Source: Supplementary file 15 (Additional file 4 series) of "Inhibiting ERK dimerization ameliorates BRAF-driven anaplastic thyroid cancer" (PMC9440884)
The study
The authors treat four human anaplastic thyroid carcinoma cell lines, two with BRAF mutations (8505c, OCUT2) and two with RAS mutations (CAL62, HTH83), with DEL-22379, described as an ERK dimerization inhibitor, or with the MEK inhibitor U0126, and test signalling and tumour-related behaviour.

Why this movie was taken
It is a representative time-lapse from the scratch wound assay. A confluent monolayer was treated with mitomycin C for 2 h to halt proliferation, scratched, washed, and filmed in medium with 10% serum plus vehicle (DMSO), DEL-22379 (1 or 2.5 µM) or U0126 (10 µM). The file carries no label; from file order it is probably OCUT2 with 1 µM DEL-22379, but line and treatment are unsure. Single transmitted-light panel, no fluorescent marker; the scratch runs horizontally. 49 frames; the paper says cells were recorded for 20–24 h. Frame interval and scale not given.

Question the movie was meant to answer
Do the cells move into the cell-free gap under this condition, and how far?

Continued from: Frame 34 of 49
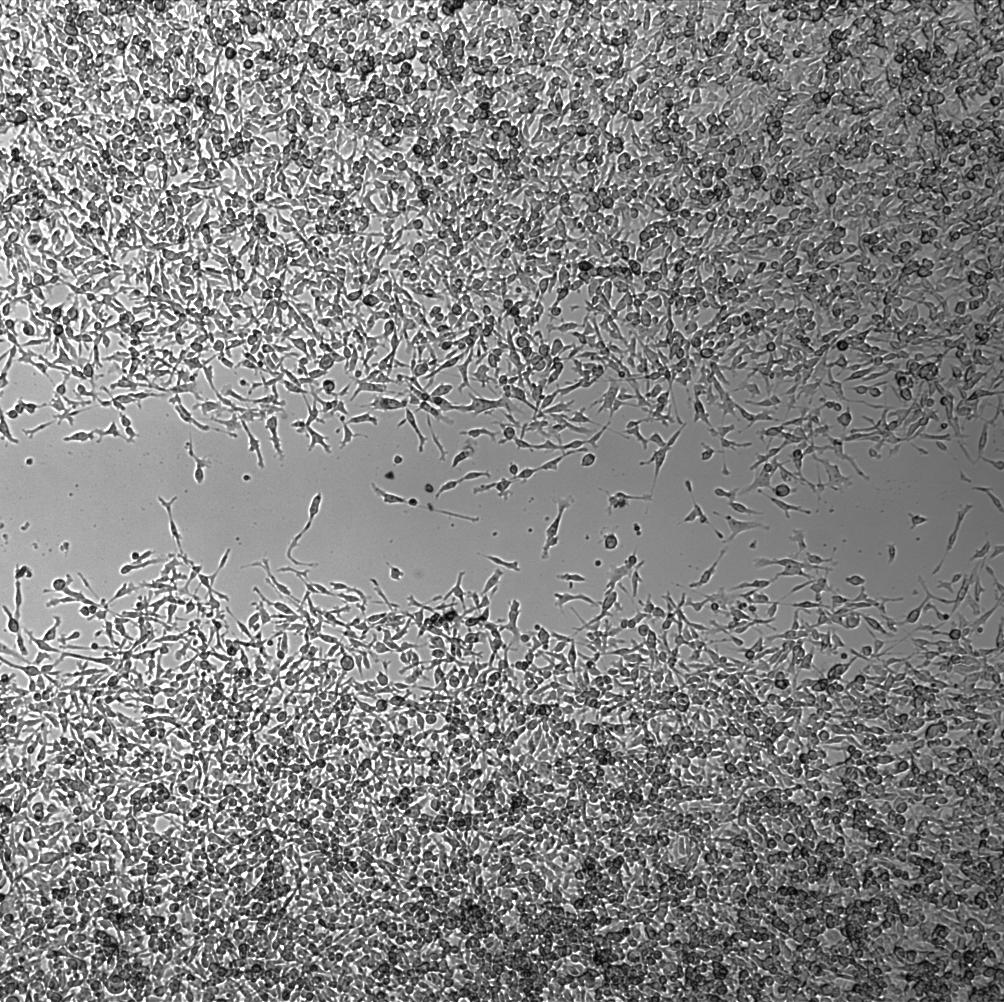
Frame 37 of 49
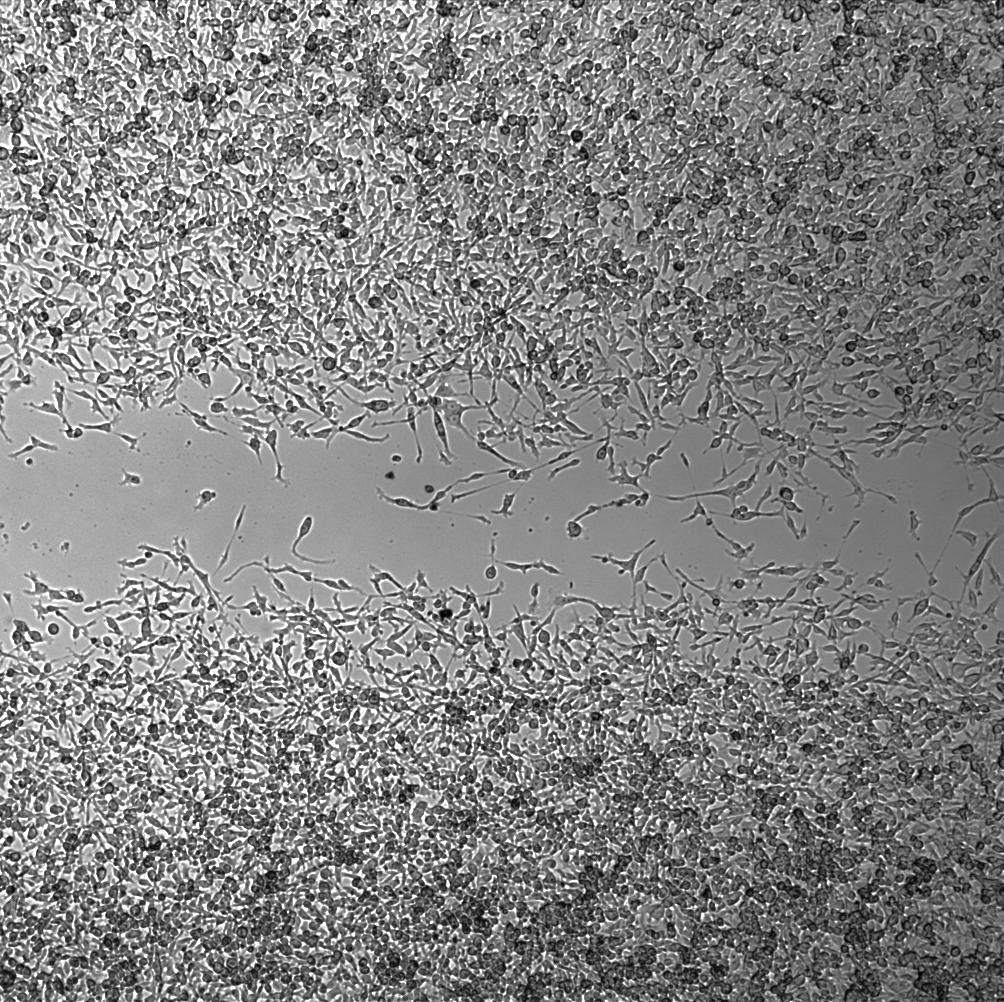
The carcinoma cells continue to trade places across the gap, but polarity fails as quickly as it forms. The follower with the forked protrusion advances, then shortens into a compact body short of the upper front. A second compact cell nearby is probably the earlier leader, back in mid-gap, although its identity is uncertain between frames; a small dark body now rides on it. A crossing is therefore not always kept. Another spindle meanwhile frees itself from the lower fringe.

The long mid-gap spindle slides steadily back toward its tail, whose tip stays put. Adhesion at that tip probably outlasts grip at the body, but the curved tail looks slack, so active reversal fits at least as well as being reeled in.

Elsewhere, a free spindle appears to join the upper scouts, and a rounded cell drifts alongside and now ends a chain of them. The fringes nearly meet there, while the opposite half stays widely open: motility persists, closure is patchy.

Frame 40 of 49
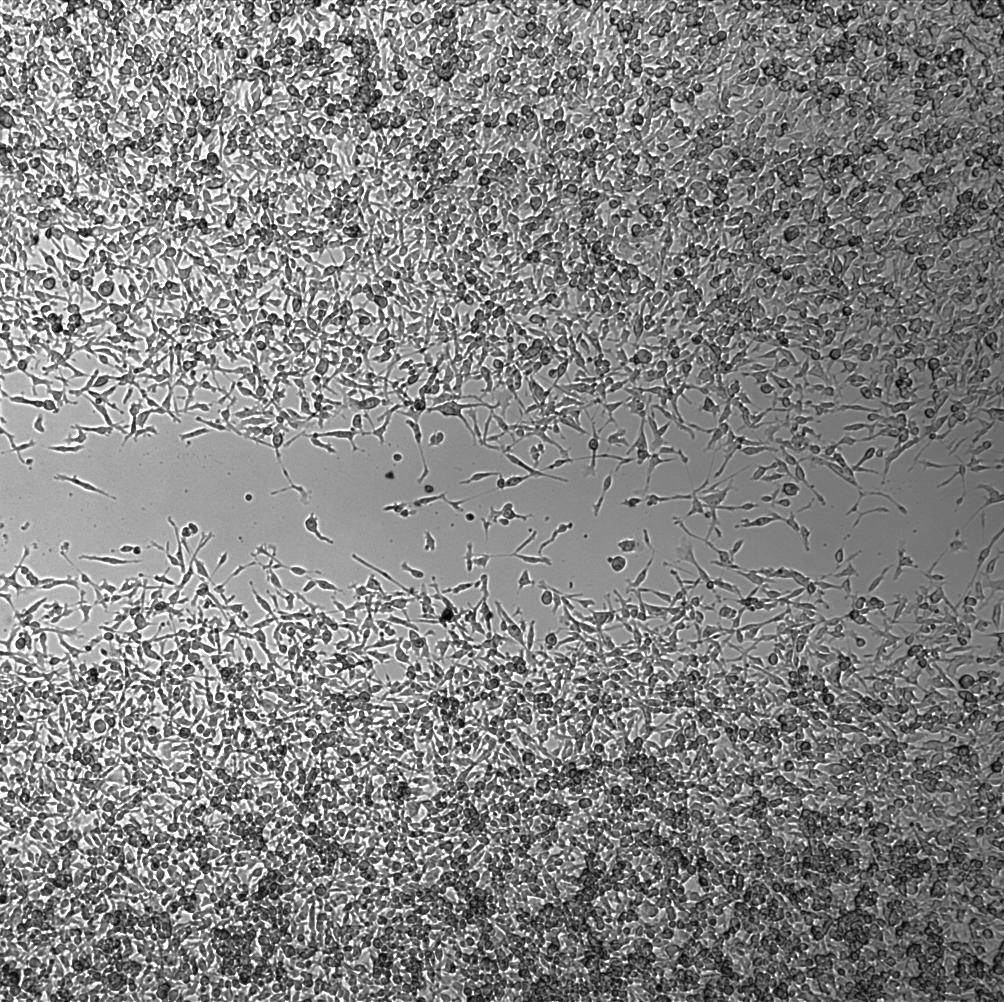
The carcinoma cells still repolarise readily, and closure now comes mainly where scouts intermingle. Of the two compact cells in the wide half of the gap, one stretches into a spindle and travels sideways, so its compactness was a pause between migratory phases rather than death. The other elongates, still carrying its small dark body, and reaches the lower fringe; there two rounded bodies of similar size now sit where one cell arrived. It may be dividing, although a rounded neighbour from the fringe could have joined it.

The cell with the curved tail stops sliding and shortens the tail, while a thin process briefly extends from its opposite end. My "steady" slide was only temporary; the tail's grip probably released and competing protrusions stalled it. At the upper front, a scout's body rounds while its thin, branched process reaches farther, so protrusion and body movement are uncoupled.

The rounded cell leaves the end of its chain and drifts toward the lower fringe, again showing weak attachment. Farther along, scouts from both fronts interdigitate, and followers fill sparse parts of the lower fringe. Open substrate persists, so closure is incomplete.

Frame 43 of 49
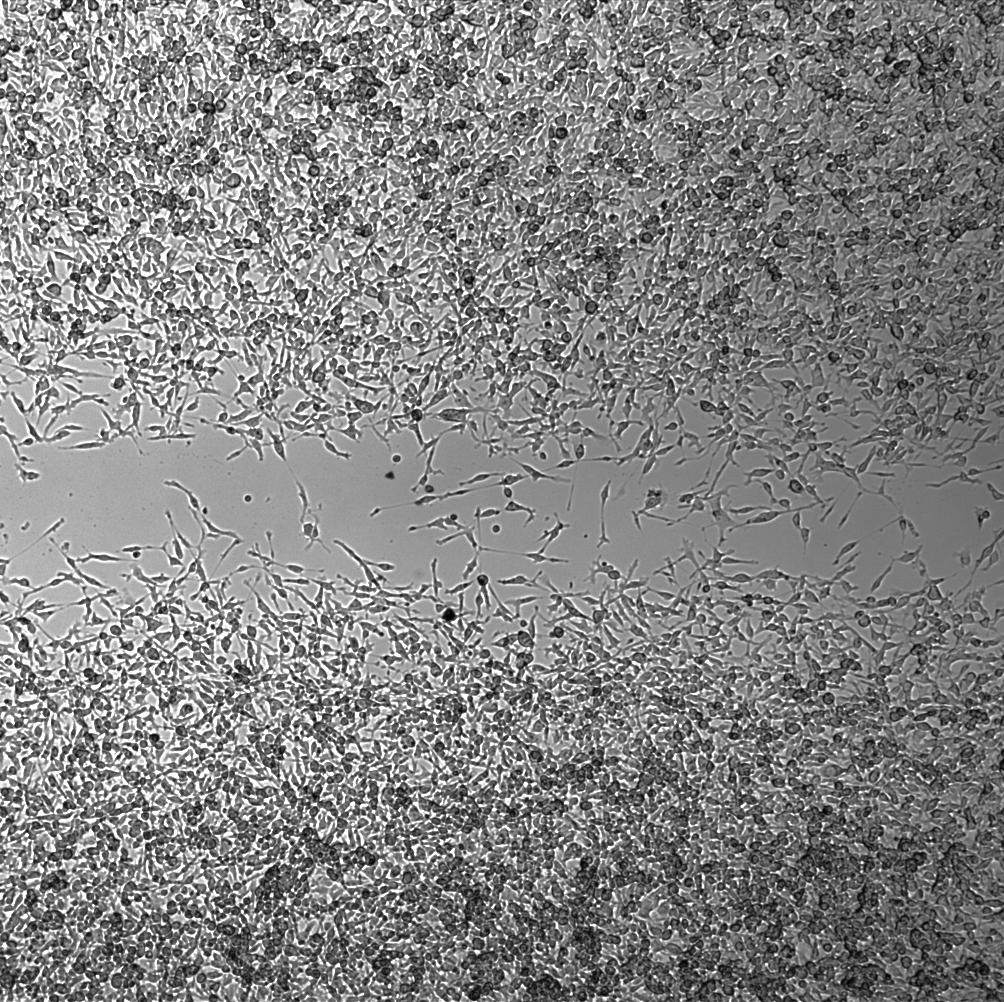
The carcinoma cells still send rounded cells back into migration, and at least some of that rounding is probably mitotic. In the wide half, the two rounded bodies at the tip of the lower fringe flatten into two spindles, leaving the small dark body behind as a third object. One arriving cell has thus probably become two, and by now they form a loose chain reaching well into open substrate. The fronts themselves advance only slowly.

The mid-gap cell that had shortened its curved tail rounds up and, within one frame, becomes two unequal compact bodies that stay side by side, with short protrusions toward the lower fringe. No other cell is seen approaching, so this one cell has either divided unequally or pinched off cytoplasm drawn in from its tail; without a nuclear marker these cannot be separated. The branched process of the upper scout now extends down to the pair and appears to touch; earlier contacts suggest this link may not last.

Near mid-field, several spindles lie end to end along the gap rather than across it, so they occupy substrate without bringing the sheets together. Motility persists, but a continuous sheet has not formed.

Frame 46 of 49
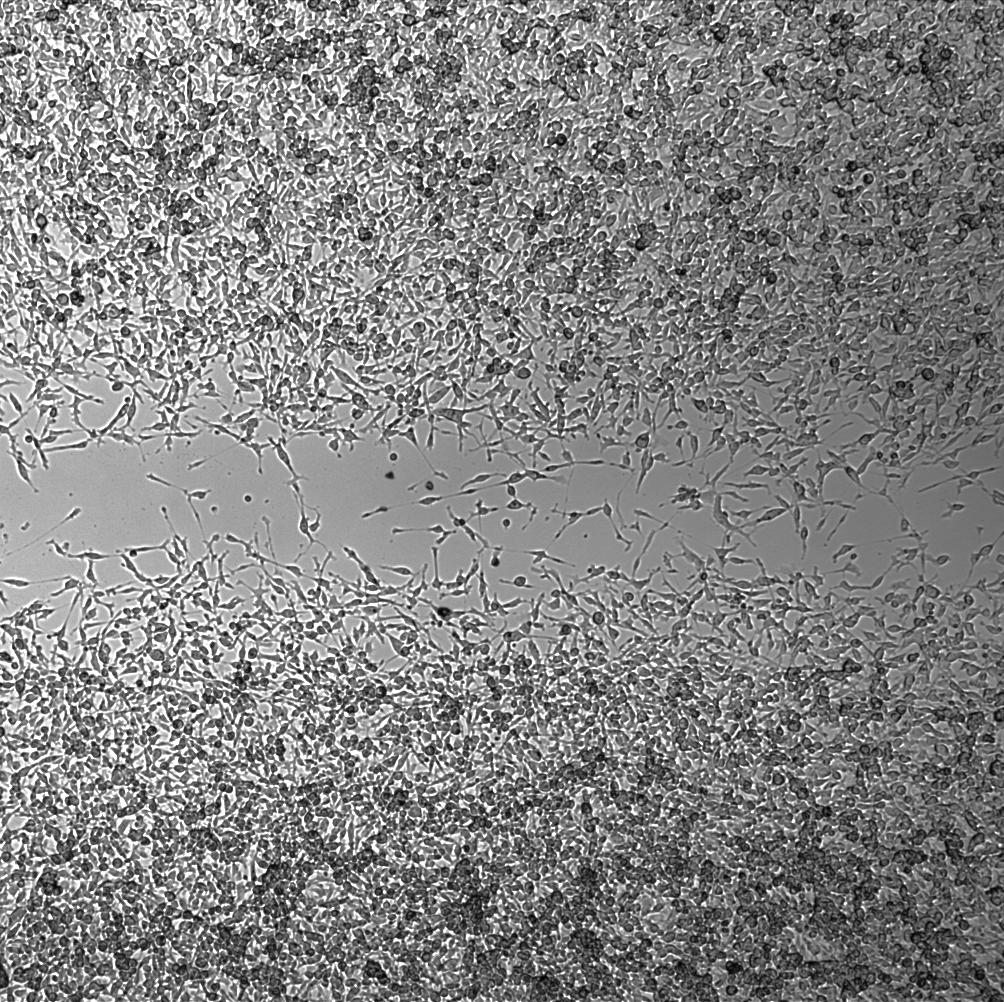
The carcinoma cells still migrate individually, and contacts in the wide half of the gap follow two fates. The loose chain from the lower fringe breaks up: its leading spindle separates and stretches a long, thin process into open substrate, while the others stay near the fringe. Meanwhile the upper scout's link to the mid-gap pair persists, so my guess that it would fail quickly was wrong over this interval. The scout's body elongates and follows its own process by less than a body length, so protrusion gives only limited transport, perhaps as actomyosin contraction draws the cell toward its forward adhesions.

The two unequal mid-gap bodies remain separate. The larger elongates, while the smaller stays rounded and has its own thin process, so this is not simply an irregular cell; unequal division or a shed fragment both still fit. At the nearby upper front, a scout withdraws and leaves a thin thread with a small terminal body, another sign that grip can outlast retraction.

Both fringes otherwise advance little. Scouts remain interdigitated farther along, with substrate still open between them, so closure remains incomplete.

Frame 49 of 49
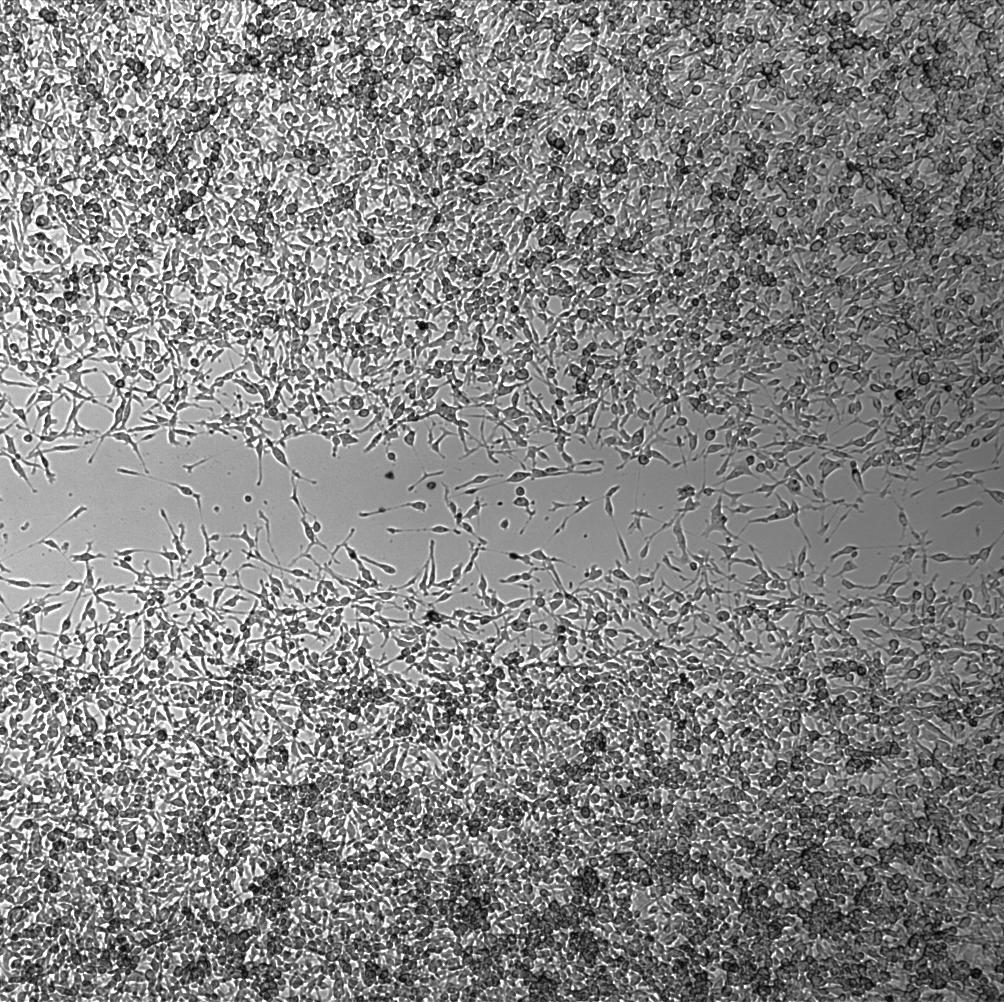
The carcinoma cells end the recording still motile but without a continuous sheet, and their fronts barely advance over this last interval. In the wide half, the link from the upper scout through the mid-gap pair persists, and thin processes from the larger body now appear to reach the lower fringe. No bodies crowd in behind it, so it is a contact bridge rather than closure. The smaller body is still rounded and tethered by a thin process, so whether the pair are daughters or a cell and a fragment stays open.

The spindle that left the lower fringe briefly becomes compact, then stretches again and shifts a little toward the upper front, trailing a thin process. Probably its forward adhesions re-formed before its rear let go. Farther along, scouts keep rearranging and interdigitating.

Overall, cells from both sides invade the gap, leaving roughly a fifth to a quarter of its original width clear in the wide half. Much of the invaded zone is sparse, because weak cohesion and changing polarity probably turn motility into net closure inefficiently, and a few divisions add cells to it. The treatment clearly permits migration; whether it slows it needs a matched vehicle movie.

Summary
The carcinoma cells respond to losing neighbours by polarising toward open substrate and crawling in. In other cells, Rac-driven protrusion, integrin grip and actomyosin contraction power this, and ERK promotes adhesion turnover and myosin activity. At frame 1 both borders are compact. By frame 7 they loosen into spindle and multipolar cells, and some rounded cells in the gap spread as well. Closure is fastest at first and slows early: by frame 19 (about 7.5–9 h if the file spans the stated 20–24 h) the gap between leading fringes is about half its original width. From about frame 13 the leading fringes approach at roughly a quarter of the initial pace, slowest at the end. Followers crowd into the fringes, while free cells wander, reverse, round up and stretch again. Their contacts form and usually break, such as the chain near frames 24–31, although one bridge lasts from about frame 43 to the end. Some rounded cells become two that spread, so a few divisions accompany migration despite mitomycin C. By frame 49 scouts interdigitate across one half of the gap, but no continuous sheet forms. Weak cohesion and short-lived polarity probably explain why active individual motility yields slow late closure.

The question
Yes, the cells enter the gap from both sides. Between frames 1 and 19 the leading fringes cross about half the original width. By frame 49 roughly a fifth to a quarter remains clear in one half, while scattered scouts occupy the other. Denser borders lag early but have nearly caught up by the end. Without a scale, only relative distance is available. Cell line and treatment are uncertain, but three neighbouring files (14, 16, 17) look alike and probably show the same line. Their leading gaps are 55–57% of the original at frame 19, against 47% here, and 18%, 10% and 2% at the end, against 14% here. If file order holds, file 14 is the vehicle, and this movie is not slower than it. With one field each and inferred labels, that cannot exclude a modest effect. In breast cancer cells, DEL-22379 disrupted stress fibres and filopodia and nearly abolished focal adhesions (PMC11792999); the long protrusions and gripping tails here suggest any such effect is at most partial.

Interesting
First, mitomycin C arrest looks incomplete. Near frames 14–17, 27–30, 32–34 and 39–42 a cell rounds, becomes two bodies and both spread; I am fairly sure of frames 32–34, less of the others. Closure therefore need not be migration alone. Nuclear tracking and EdU would count divisions. Mitomycin C can itself slow migration in fibroblasts (PMC7529912), so dose matters.

Second, both sheets look more crowded with compact, dark cells by frames 40–49 than at frame 1. The probable vehicle shows this too, though less, so it is not unique to this treatment. Division, rounding under stress or piling up could cause it, and focus contributes. A death marker would help.

Third, rounding has more than one meaning. Some compact cells re-spread as one migrating spindle (frames 37–40), others as two. Thin processes also stay attached after bodies move, and some leave apparent fragments (frames 31 and 46), which suggests slow rear release; a drug link is speculative. Sparse actin, paxillin and nuclear labels with an ERK activity reporter, across vehicle and drug doses, would test these readings.

